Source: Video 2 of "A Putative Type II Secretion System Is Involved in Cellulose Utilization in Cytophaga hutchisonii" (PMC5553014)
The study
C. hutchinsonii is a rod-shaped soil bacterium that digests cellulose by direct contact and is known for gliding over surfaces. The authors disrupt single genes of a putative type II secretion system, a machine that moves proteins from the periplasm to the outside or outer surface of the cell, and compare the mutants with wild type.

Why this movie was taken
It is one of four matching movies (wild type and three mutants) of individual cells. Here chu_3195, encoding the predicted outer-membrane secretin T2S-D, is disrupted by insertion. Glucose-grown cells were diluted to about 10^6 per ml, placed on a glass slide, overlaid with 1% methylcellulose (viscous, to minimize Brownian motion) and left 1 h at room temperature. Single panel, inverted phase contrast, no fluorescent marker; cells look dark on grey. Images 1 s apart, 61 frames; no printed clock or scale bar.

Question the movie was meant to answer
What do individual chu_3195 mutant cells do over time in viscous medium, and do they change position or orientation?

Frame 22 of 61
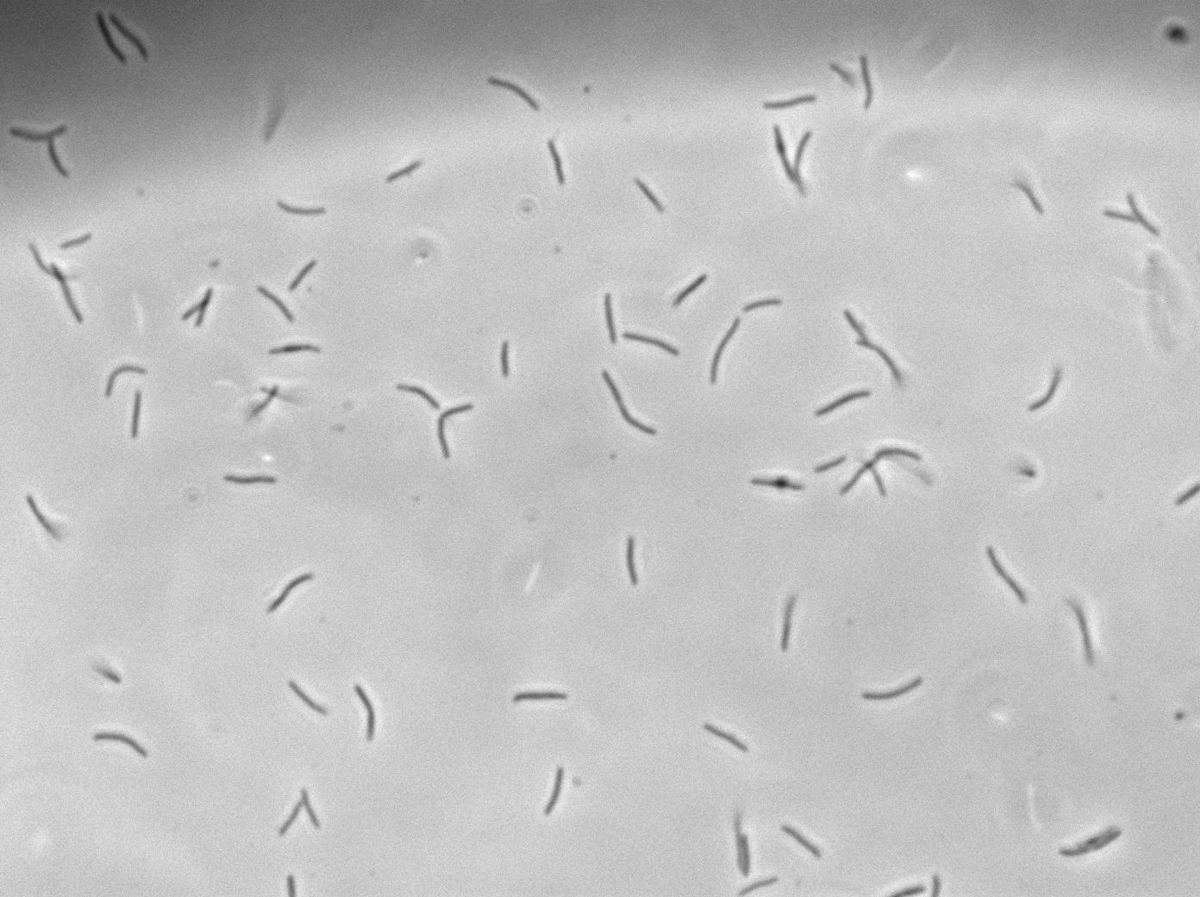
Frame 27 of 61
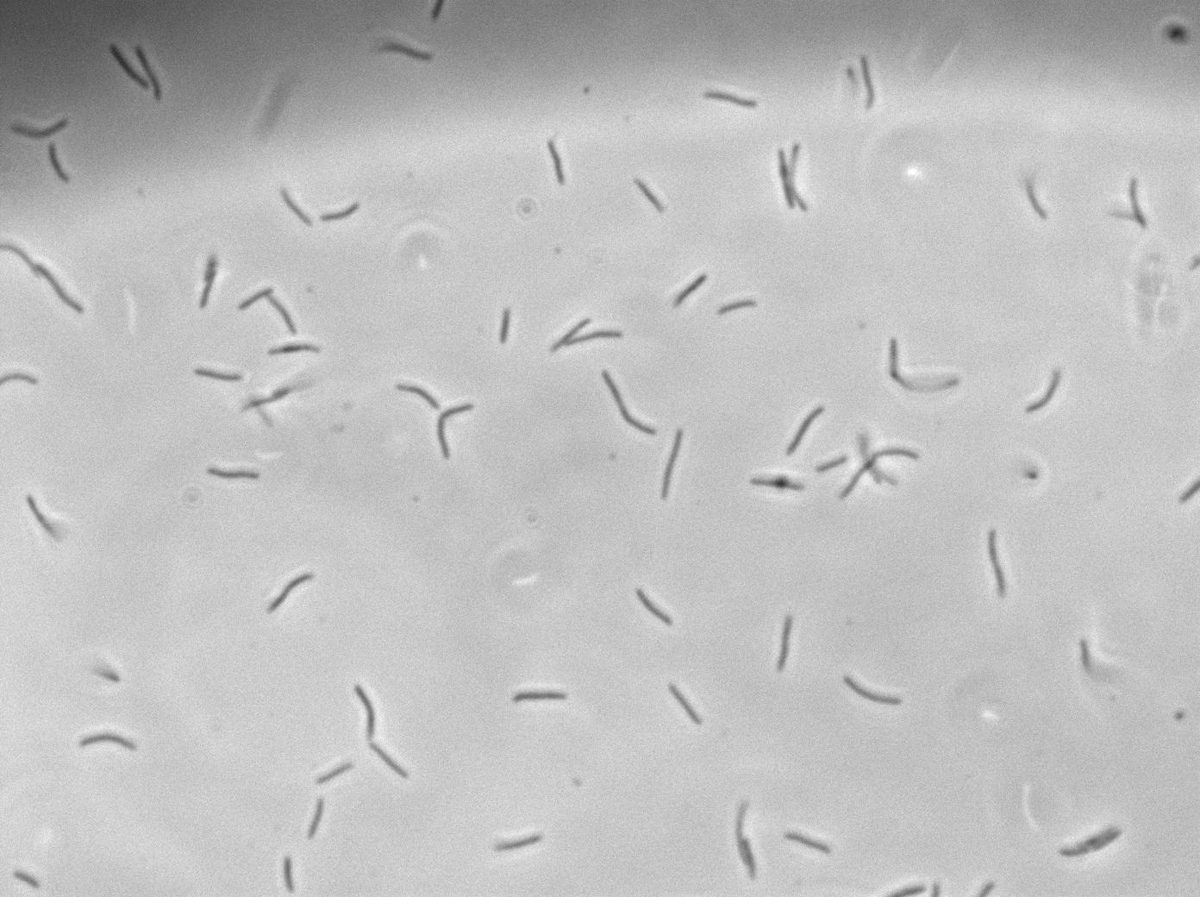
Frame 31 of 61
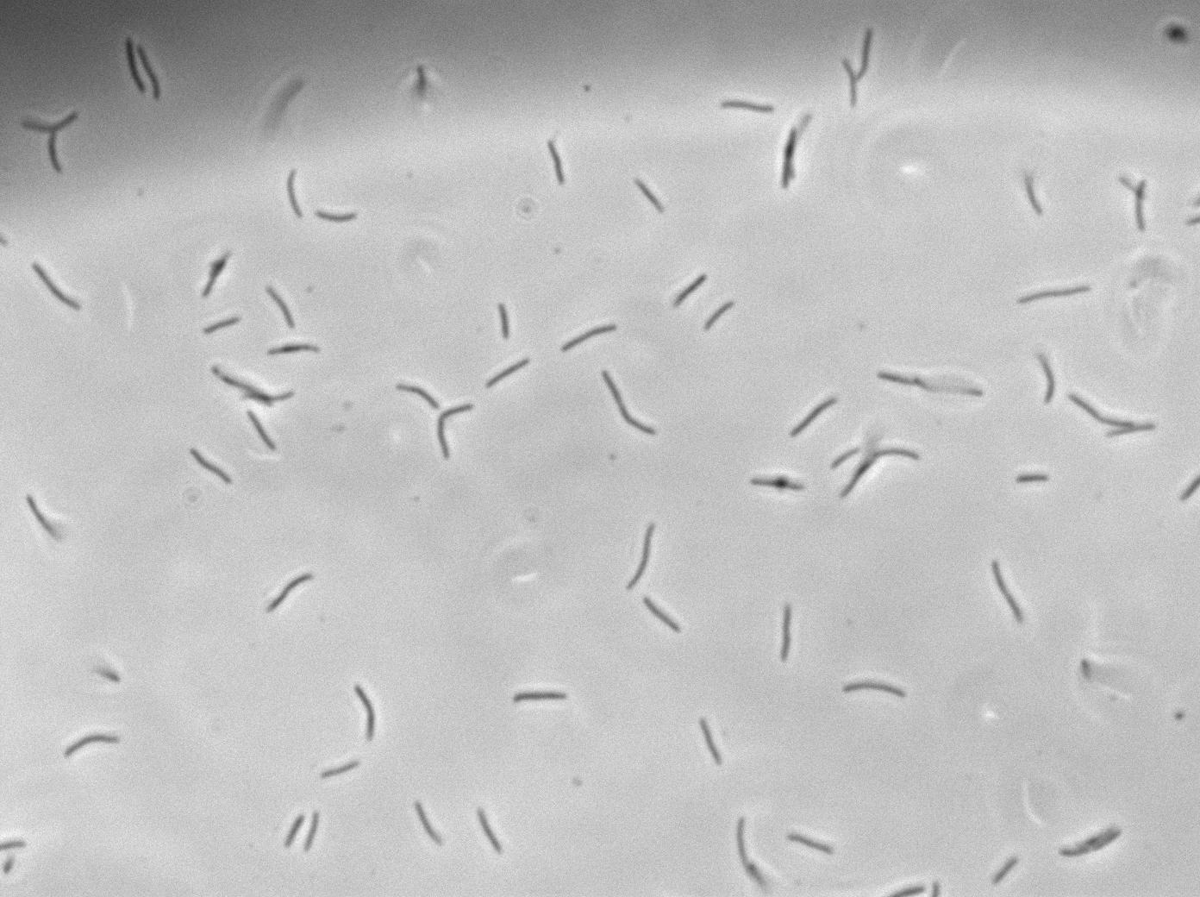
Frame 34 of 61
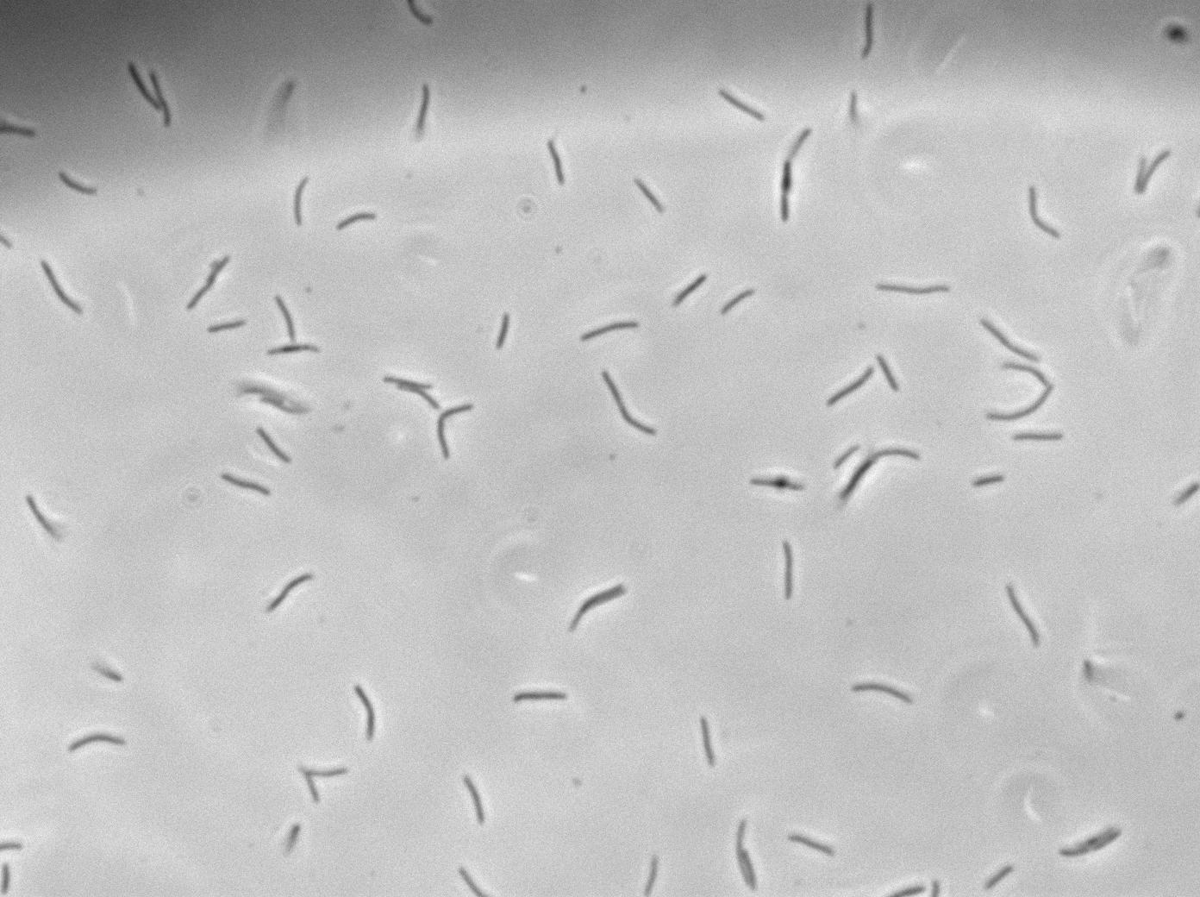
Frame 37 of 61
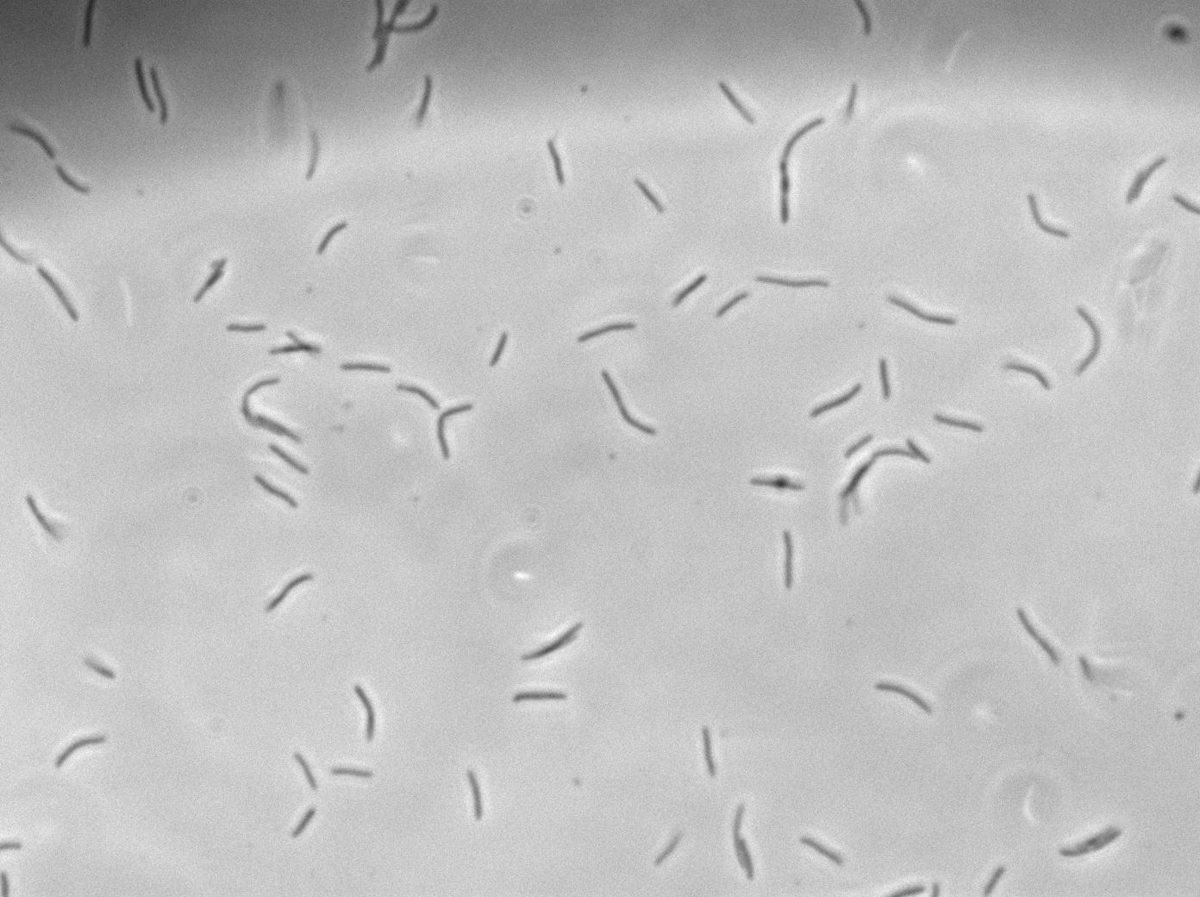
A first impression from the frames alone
A held curved cell looks like a hollow lens, possibly spinning about its long axis in place. The arm shows as a pale spindle with two edges in several frames (clearest in 30-31) while it stays beside its sharp short partner. By frame 33 a sharply focused curved cell lies in its place. The notes read the arm as simply out of focus. A curved rod rolling quickly during the exposure would sweep both arch and cup outlines and leave this shape, which would mean rolling can continue without travel. Defocus also produces pale centres with dark edges in phase contrast, so the reading is a guess.

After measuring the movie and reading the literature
Lens-shaped cell is probably an out-of-focus arch
One bent gliding bacterium that looks like a hollow lens for seven seconds is best explained as an arch standing partly out of focus; full spinning fits poorly, but small fast rocking could not be tested at one frame per second.

Gliding relatives of Cytophaga hutchinsonii turn about their long axis as they move, so a held cell that kept spinning without travelling would be worth knowing about. The first reader saw a bent cell that looked like a hollow lens and offered that reading, while warning that poor focus could look the same.

The deciding test cannot be made here. It needs a focus series or filming at 100 frames per second, and these files give one focal plane and one frame per second. What follows narrows the choice without closing it.

The lens is real, in one cell. In frames 24-31 the longer arm of an L-shaped pair is a pale spindle beside a sharp short partner. Two dark edges 7-9 px apart stand out in three of five frames profiled, and the middle is 12-17 px wide. What appears to be the same cell lying flat in frame 32 is 7 px wide and about twice as dark.

Complete turns fit badly. The flat cell is an arc about 65 px long with a bow of 13-16 px; spun about the line joining its ends it should show equal edges 26-28 px apart. The observed gap is a third of that, the lower edge is about twice as dark as the upper in frames 27 and 29-31, and frame 26 has one edge. Fitted directly to four frames, a full turn was worst in all four, with correlations of 0.55-0.79 against 0.81-0.92 for a motionless standing arch. The arch had more settings to choose from, and the spacing argument assumes the same cell before and after frame 32.

An arch standing nearly on edge, its ends near focus and its middle not, explains the pattern most simply. Three other cells, one each in Video3, Video4 and this movie, broaden in their pale parts in a similar way. None copies the lens exactly, and none of the three other movies yielded a two-edged lens in the frames searched.

Small rocking remains possible. A rocking arch fitted as well as a still one, within 0.003 in every frame, and in profile my static models did not make the two edges. Only one pair of frames, 29 and 30, shows the cell steady. Rocking might also be thermal. Between frames 32 and 33 the bow switches sides, but while the cell moves away.

The source paper uses these movies only to say that mutant motility looks normal. Rotation during gliding is published for Flavobacterium johnsoniae, as is rotation of tethered cells. This lens gives no evidence for rolling in place.

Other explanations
1) Complete repeated turns within each exposure: about 2%. Against: worst fit in 4 of 4 frames; predicted edges 26-28 px apart for a 16 px bow, observed 7-9; edges unequal about 2:1 in f27 and 29-31, one edge in f26. For: a full turn also gives a pale centre and pinned ends, and its f25 fit is fair (0.785). The spacing argument rests on the f32-33 cell being the same cell; a much straighter cell would sweep a narrower lens, though still an even one.
2) Small rocking (best fits +/-10 to 30 degrees) of a standing arch, faster than the exposure: about 12%. Fits as well as no motion. Against, weakly: edge spacing is alike in f29 and f30, with a registered difference of 3.7 grey against 2.3-2.6 in empty background; other frame pairs differed more (5.4-12.7), partly from failed registration and the partner's movement, so steadiness is shown for one pair only. Rocking could be thermal.
3) Two overlapping cells or a file artefact: about 1%.

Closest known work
Nearest: PMC9870892 (opened, passages): gliding Flavobacterium johnsoniae rotate counterclockwise about the long axis, seen by TIRF of a surface label. Same: long-axis rotation in a gliding Bacteroidetes cell. Differs: species, label, and rotation while translocating. PMC12239597 (opened, passages): sheared cells tethered by anti-SprB rotate at a mean 1.3 Hz; turning without travel, but a tethered assay, not roll of a held arc. PMC8986121 (opened, passages): describes screw-like advance as a proposal. PMC7906972 (opened, passages): C. hutchinsonii glides on glass; no roll in the passages read. Left as new: nothing established; only an untested possibility of small rocking in a held arched cell.

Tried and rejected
Unmasked template search returned mostly dark cell ends; a check was a syntax error. Masked searches recovered the lens (0.77-0.97) but lower hits are largely ordinary or defocused cells; 7 (Video3) and 8 (Video4) hits above 0.75 in a check included no clear two-edged lens among those displayed. First hand-picked static controls were empty or unsuitable. Integrated darkness depended too much on background. Profile-only modelling did not reproduce the two edges with a static arch, and direct fitting did not separate static from rocking.

